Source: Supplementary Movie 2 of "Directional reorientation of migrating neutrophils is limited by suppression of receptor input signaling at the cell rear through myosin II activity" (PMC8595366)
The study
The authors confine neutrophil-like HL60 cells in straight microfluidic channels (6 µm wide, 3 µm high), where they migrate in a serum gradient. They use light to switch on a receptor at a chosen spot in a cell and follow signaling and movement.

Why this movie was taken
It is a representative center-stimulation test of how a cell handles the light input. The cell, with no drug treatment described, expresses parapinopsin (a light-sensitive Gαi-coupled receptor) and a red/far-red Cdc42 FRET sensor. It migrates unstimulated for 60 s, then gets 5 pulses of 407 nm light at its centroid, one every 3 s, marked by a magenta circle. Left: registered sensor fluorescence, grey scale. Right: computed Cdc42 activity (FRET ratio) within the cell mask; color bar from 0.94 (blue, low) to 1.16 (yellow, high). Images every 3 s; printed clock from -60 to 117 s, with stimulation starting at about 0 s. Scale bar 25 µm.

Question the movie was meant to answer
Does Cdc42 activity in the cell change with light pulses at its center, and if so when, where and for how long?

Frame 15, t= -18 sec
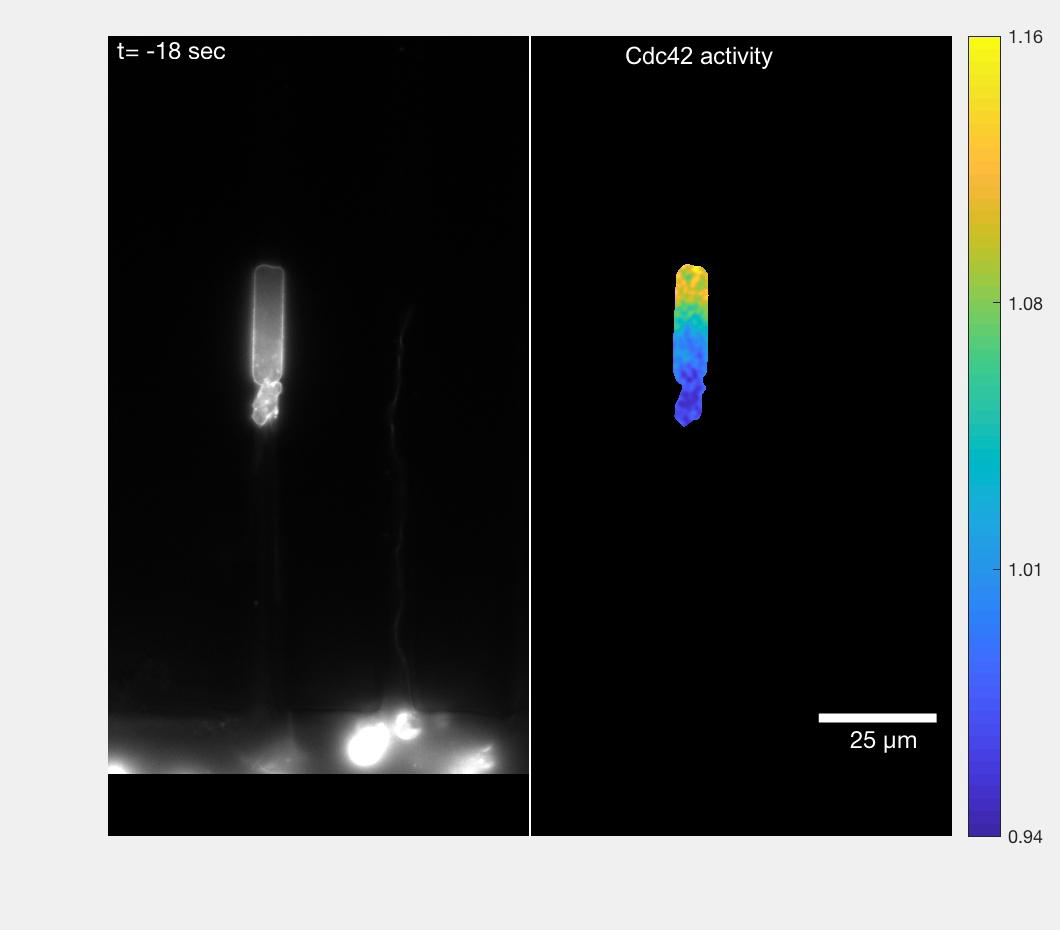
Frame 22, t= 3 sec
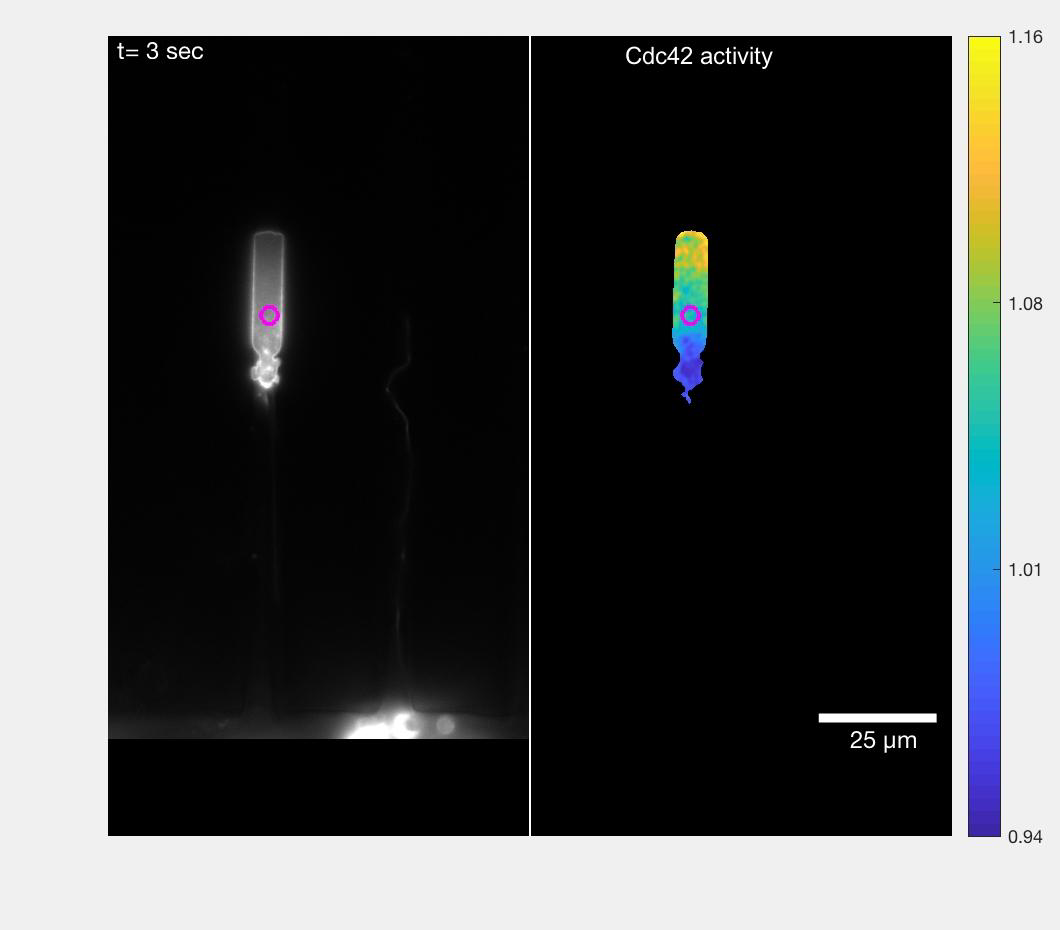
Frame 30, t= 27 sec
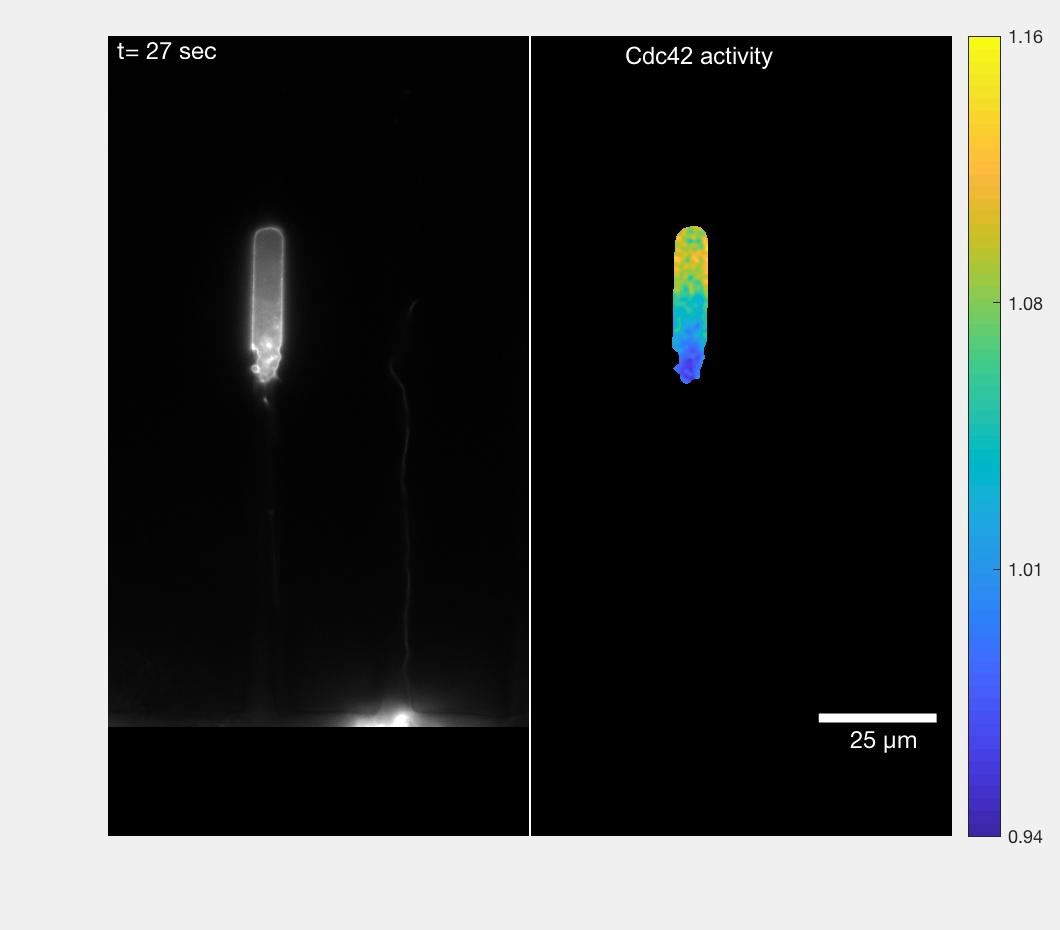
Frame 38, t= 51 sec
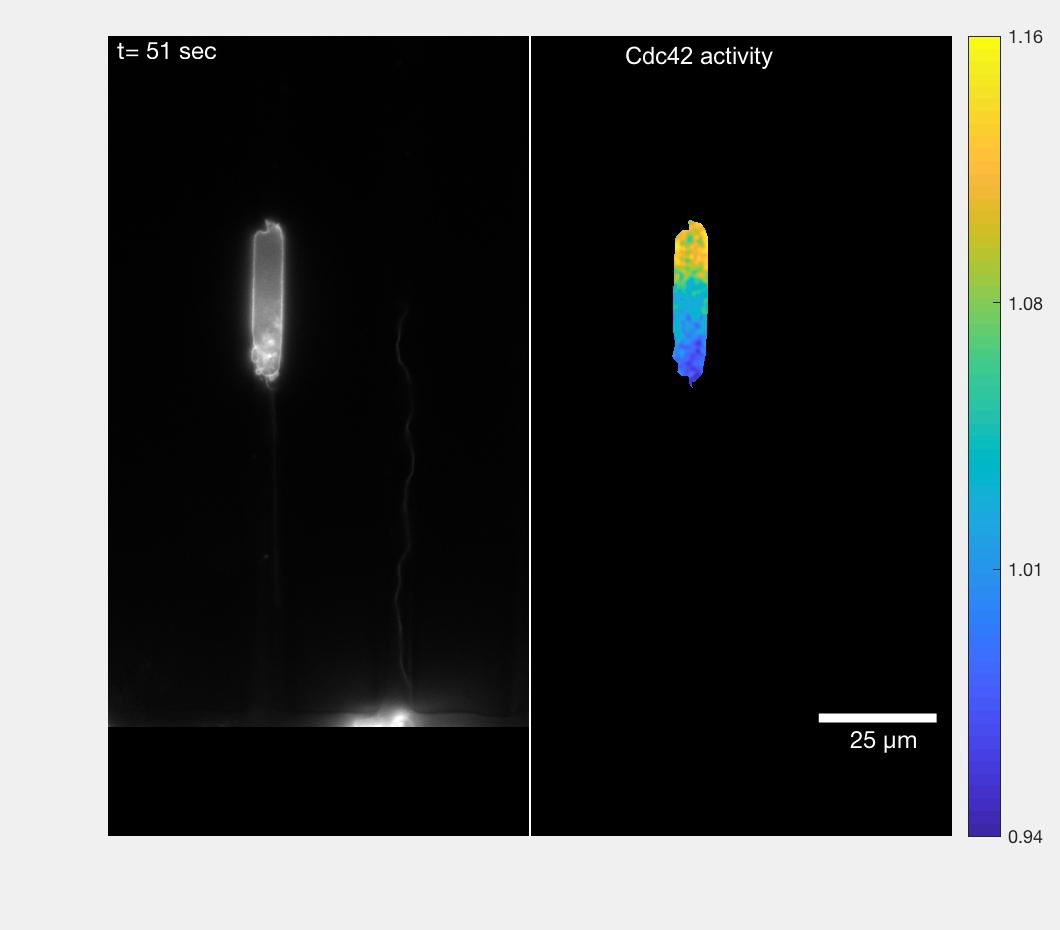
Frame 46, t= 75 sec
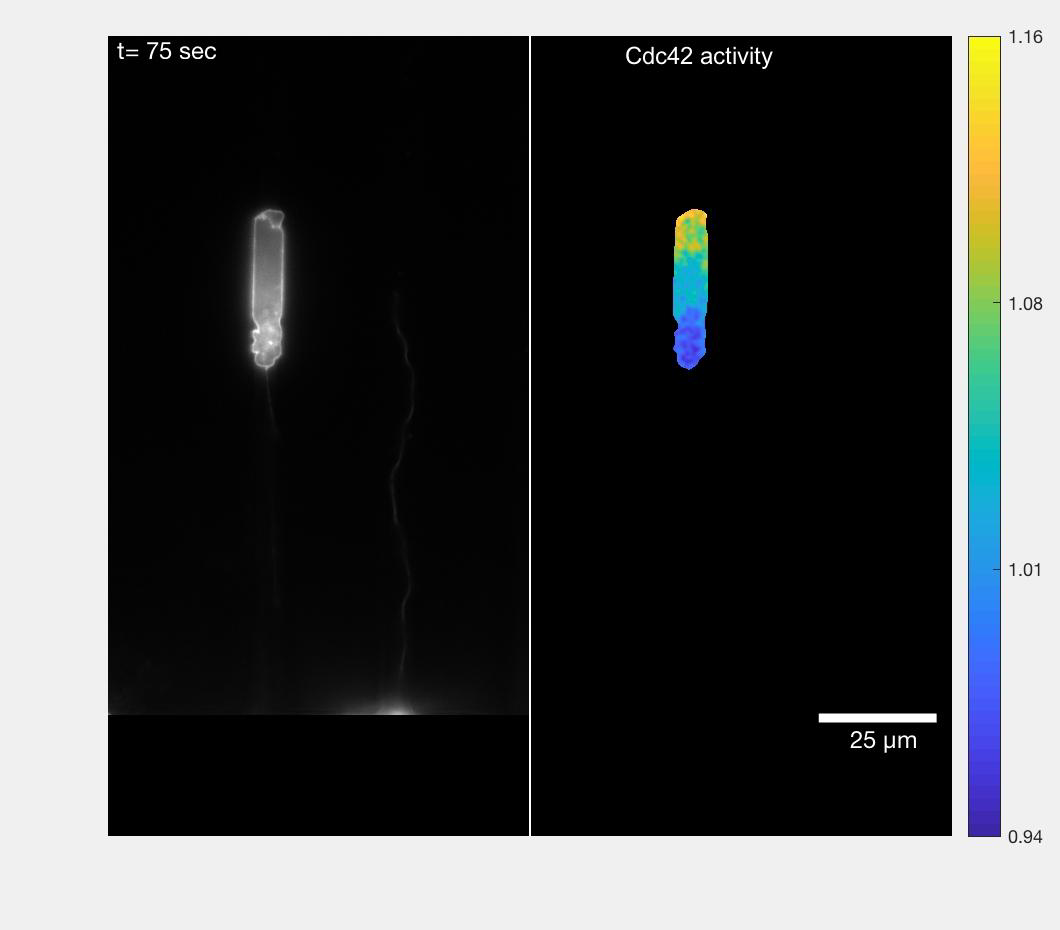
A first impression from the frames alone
A Cdc42 pulse of about 30 s at the cell center is followed by a stall, a backward slip and about 100 s of poor crawling. Seen: steady crawling at about 0.35 µm/s stops within about 6-12 s of the first marked pulse. The cell slips back about 1 µm between 24 and 39 s and never regains its earlier speed, although the mid-body ratio is mostly back near baseline by about 33 s and the front stays the highest-activity zone. Established: Cdc42 organizes actin at the neutrophil front. Inference: a short competing Gi input may disrupt protrusion or adhesion through something slower than Cdc42 itself, such as actin network loss, Rac, myosin or membrane tension. A high Cdc42 ratio at the front is therefore not enough for advance. There is one cell and no light control, and these cells may pause spontaneously.

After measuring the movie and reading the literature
Light at one cell's center halts its crawling
In the one movie of its kind, a crawling neutrophil-like cell given five brief light pulses at its middle stops within about ten seconds, slips back about a micrometre and then creeps at a fifth of its old speed; why it stays slow was not tested.

What could not be tested comes first. There is one center-stimulated movie, no opsin-free or retinal-free crawling cell, and no myosin, actin or Rac signal in this cell. The cause of the stall is therefore open.

What is seen, in 1 of 1 cell: even crawling at 0.35 µm/s, slowing beyond noise by 9 s, a stop, a backward slip of about 1 µm between roughly 21 and 39 s, then creeping at 0.07-0.13 µm/s. Speed over 60-117 s is 19% of before. The channel mouth makes no matching jump while it is in view. The observation stands.

The first reader reasoned that Cdc42 recovered but movement did not, so a high front is not enough. In the pixels, recovery is partial. The tip dips, the maximum moves behind it for about 24 s, and the rear stays above baseline to the end, so front-rear contrast stays about 15-20% lower. The general statement is in any case already made by the authors for reversing cells (Fig 2).

The behaviour resembles rear-stimulated cells in the paper. Both medium cells I tracked stall and run at 27-29% of earlier speed, and both no-response cells keep moving over that period. The paper plots this slowing with loss of rear myosin. I therefore first favoured spread of the signal to the rear. A direct check weakened that: the no-response cell in Movie 3 has a rear Cdc42 rise as large as this cell's and keeps crawling, and the medium cell's rise is more than twice as large. After 39 s no regional ratio predicts speed once time-shifted data are used as the null. The timing is mixed: mid-body first, rear at 6 s, speed at 9 s, tip at 18 s. Rear involvement, competition from the new central zone, and a slower change that Cdc42 does not report all remain, in that order but close together.

A chance pause is unlikely but not excluded. None of 10 targeted cells stalled in a full 30 s window before light, yet one slowed around the onset of light, another slowed late, and two untargeted neighbours were nearly still throughout.

One timing caution: the mid-body ratio rises from -3 s, before the first marked pulse, so either it began on its own or the printed clock and marks are off by a frame or two. The 6 s versus 9 s order should not carry weight.

The paper uses center pulses only to count Cdc42 responders and plots no speed for them. What is left as new is a stall after center pulses, in one cell: a new case of a known kind.

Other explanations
Mid-body competition with the front, about 30%. For: mid is the first and largest change; the maximum moves behind the tip; mid rises again to 1.06 at 90-117 s with no light, when the cell nearly stops again. Against: tip falls (18 s) only after speed falls (9 s); mid versus speed after light is not significant (p 0.32). 
Slow Cdc42-independent change in actin, Rac, myosin or tension (first reader), about 20%: unmeasured. For: late speed is not explained by any Cdc42 region. Against: its premise of restored polarity is only partly met. 
Spontaneous slowing, about 8%. Against: 0 of 10 targeted cells had a 30 s window below 25% of own speed wholly before light (lowest 0.60). For: targeted cells may have been chosen as crawlers; two untargeted neighbours in Movie 3 barely move throughout (-0.02 to 0.03 µm/s by interval); the Movie 4 reversed cell's slowing window begins 15 s before light; the Movie 4 no-response cell drops to 0.21 of its speed late. 
Light damage, about 7%. Against: 2 of 2 no-response cells, shown as given 12 rear pulses, keep moving; but that is the rear, not the middle. No opsin-free crawling control exists here. 
Stage artefact: against, a check.

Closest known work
Nearest: PMC8595366 (source, passages and figures opened): same cell line, opsin and channels; stall, backing up and slow recovery after 12 rear pulses. Left as new: the same kind of stall after 5 center pulses, in one cell. 
PMC8595684 (passages opened): center pulses with the same opsin, Cdc42 rise local and short, spatial analysis limited to nonpolarized and slow cells; retinal and no-light controls for Cdc42; I saw no crawling speed after a center pulse. 
PMC10150694 (passages opened): competing fronts in channels; speed and Cdc42 fall gradually; no center pulse. 
PMC10553818 (passages opened): opto-PI3K in HL-60; back stimulation causes U-turns or depolarization; uniform light mainly deviates paths; 2D. 
PMC4422560 (passages opened): chemoattractant raises speed, the opposite sign. 
PMC3795335 (passage opened): uniform cAMP in Dictyostelium, no match on cringe. The 'cringe' response is a memory lead, untested.

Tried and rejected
Rear Cdc42 rise as sufficient cause: came out against, a no-response cell has the same rise. Regional ratio as predictor of late speed: none passes a circular-shift test after 39 s. Tip loss as trigger of the stop: tip crosses 3 SD after speed does. Rear width as predictor: no relation after light. Stage drift, bleaching, saturation: not the cause. Neighbours as unstimulated controls: tracked now, but both are nearly immobile so they cannot show whether crawlers pause. First channel-mouth measure used a wrong window, replaced in a check. Ratio values in Movie 3 are color readings at low resolution. Literature searches gave no direct report; that is not proof of absence.

